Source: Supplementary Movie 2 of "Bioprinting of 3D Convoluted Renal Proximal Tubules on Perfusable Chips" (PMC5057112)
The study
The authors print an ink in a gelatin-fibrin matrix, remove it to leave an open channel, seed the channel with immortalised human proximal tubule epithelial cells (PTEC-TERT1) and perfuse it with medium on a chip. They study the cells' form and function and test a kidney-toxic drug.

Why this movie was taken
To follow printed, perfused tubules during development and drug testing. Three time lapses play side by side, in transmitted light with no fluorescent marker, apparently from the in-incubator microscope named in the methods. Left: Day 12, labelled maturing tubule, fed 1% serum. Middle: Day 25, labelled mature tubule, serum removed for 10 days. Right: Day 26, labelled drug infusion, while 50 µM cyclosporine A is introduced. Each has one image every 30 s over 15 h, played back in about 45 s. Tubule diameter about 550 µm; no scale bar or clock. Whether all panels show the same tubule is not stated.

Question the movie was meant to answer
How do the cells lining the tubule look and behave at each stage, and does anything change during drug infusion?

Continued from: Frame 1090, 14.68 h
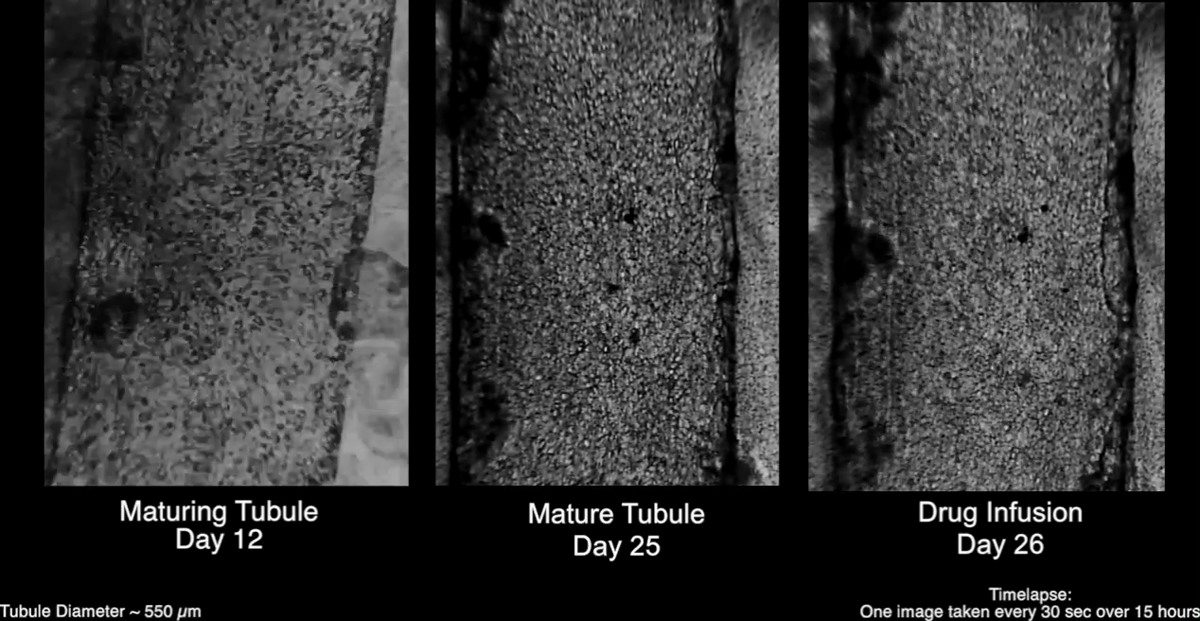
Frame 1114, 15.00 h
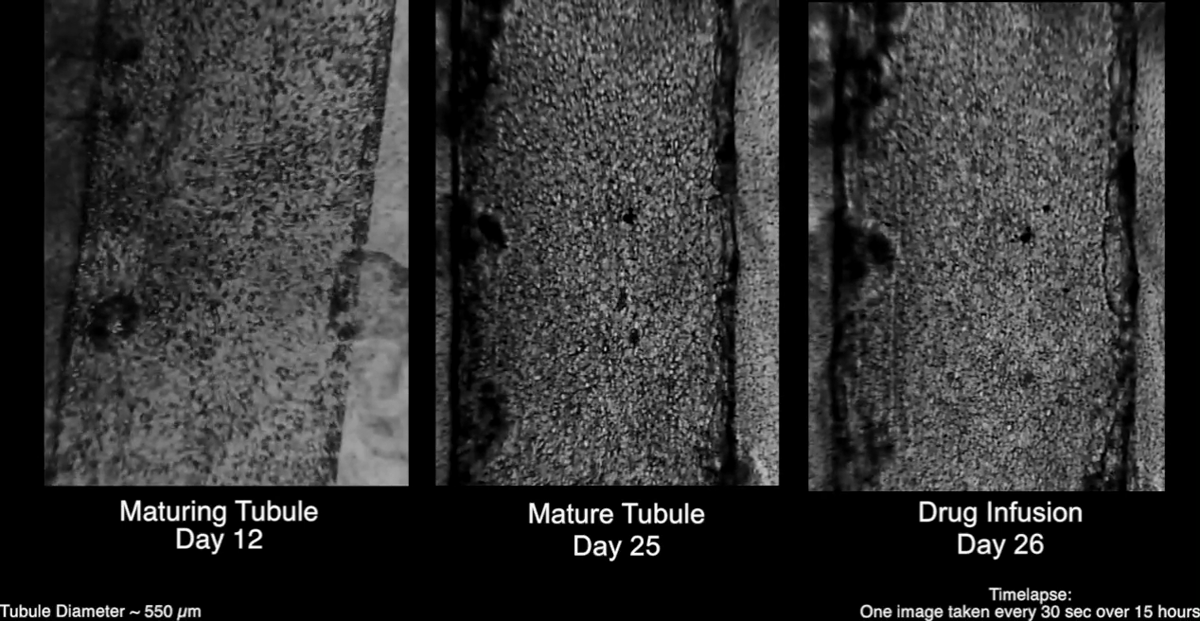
The mature day 25 lining stays packed while the loosened lobe moves again and changes shape. It first recoils slightly just as the second body flicks back about 15 µm, then shifts about 25 µm along the tubule and away from the near wall within minutes, going from lying across the tubule to lying along it. The second body returns to its place and the fixed clump doesn't move. Two separate bodies jerking backward together, over cells that stay still, points to a pulse in the flow. The lobe is therefore probably a weakly held shed cell or cluster slipping and turning, though an adherent cell can't be fully excluded.

The cyclosporine-exposed sheet ends the recording continuous, with its clump and neighbour still making the recurring sideways shifts of a few micrometres and its inner wall line no wider. Over these 15 h no gross retraction or shedding is visible; junctional leak and metabolic injury would need permeability and viability tests.

In the day 12 layer, dark profiles still move a median of about 3 µm in 20 minutes, against less than 1 µm in the older linings, while the wall clumps stay in place, so migration continues to the end.

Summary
Human proximal tubule cells line a perfused gel channel. In the kidney, this polarised, junction-sealed epithelium reabsorbs solutes and takes up drugs. At day 12, in serum, the lining is looser, mixing round and elongated cells that keep migrating: dark profiles move a median of 7 to 8 µm in an hour, the fastest tenth 16 to 20 µm. A blank view at about 14.6 h was an imaging dropout.

At day 25, after serum removal, small cells stay packed wall to wall and, once early settling ends, usually move 1 µm or less in an hour. Loose dark bodies travel over them: one moves about 130 µm along the tubule by 1 h and joins the mid-lining clump near 2 h, a piece leaves the clump's far side from about 0.8 h, and a lobe separates near 9.5 h and moves on to the end.

During cyclosporine infusion at day 26, one body moves about 250 µm between 1.9 and 2.9 h, partly in leaps, and lodges at the wall by about 3.3 h. The lining stays continuous. Local cell patterns still match those of day 25, so this is almost certainly the same tubule.

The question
The movie answers the first part well. The maturing lining is less uniform and roughly ten times more motile than the mature one (3 to 15 h). This fits a jammed, quiescent mature sheet; in other epithelia, jamming accompanies junction maturation (PMC7404176). Age, serum and density can't be separated.

During drug infusion, the cells stay about as still as at day 25 and show no clear gross retraction, gaps or detachment (0, 2.91, 11.40 and 15.0 h). Moving bodies also occur without drug. Unlabelled images can't show junctional leak, transport or metabolic injury, and drug arrival time is unknown. Without a parallel vehicle control, this neither demonstrates nor excludes toxicity of 50 µM cyclosporine. The authors' stained tubule after 100 µM for 24 h (Movie S3) does show openings in the cell layer, though their cause can't be judged from that rendering.

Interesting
1. Loose bodies on the mature lining all advance the same way along the tubule, often in steps, and one flicks backward about every 15 minutes (5.8 to 8.5 h) and returns. At 14.7 h two bodies jerk back together. They are probably shed cells loosely held in pulsing flow. I am confident of the movement, less of their identity. Stop or reverse perfusion while imaging viability and membrane labels.

2. The day 26 lining shifts 4 to 6 µm sideways about every 13 minutes, while one wall moves half as far and the other hardly moves; day 25 lacks shifts this strong. A mobile body leaps during one (1.99 h). Pressure flexing the gel is likely, a cyclic focus change possible. Record inlet pressure alongside z-stacks.

3. An inner, scalloped line outlines a bulge nearly 200 µm long at one day 26 wall, sharper from 2 to 3 h but not widening, with a milder version at day 25. It could be epithelium stably lifted from the gel, like the fluid-filled domes of other confluent epithelia (PMC10690596), or the tube's curved side. Confidence in lifting is low. Image cross-sections stained for laminin and integrins, alongside vehicle-treated tubules.

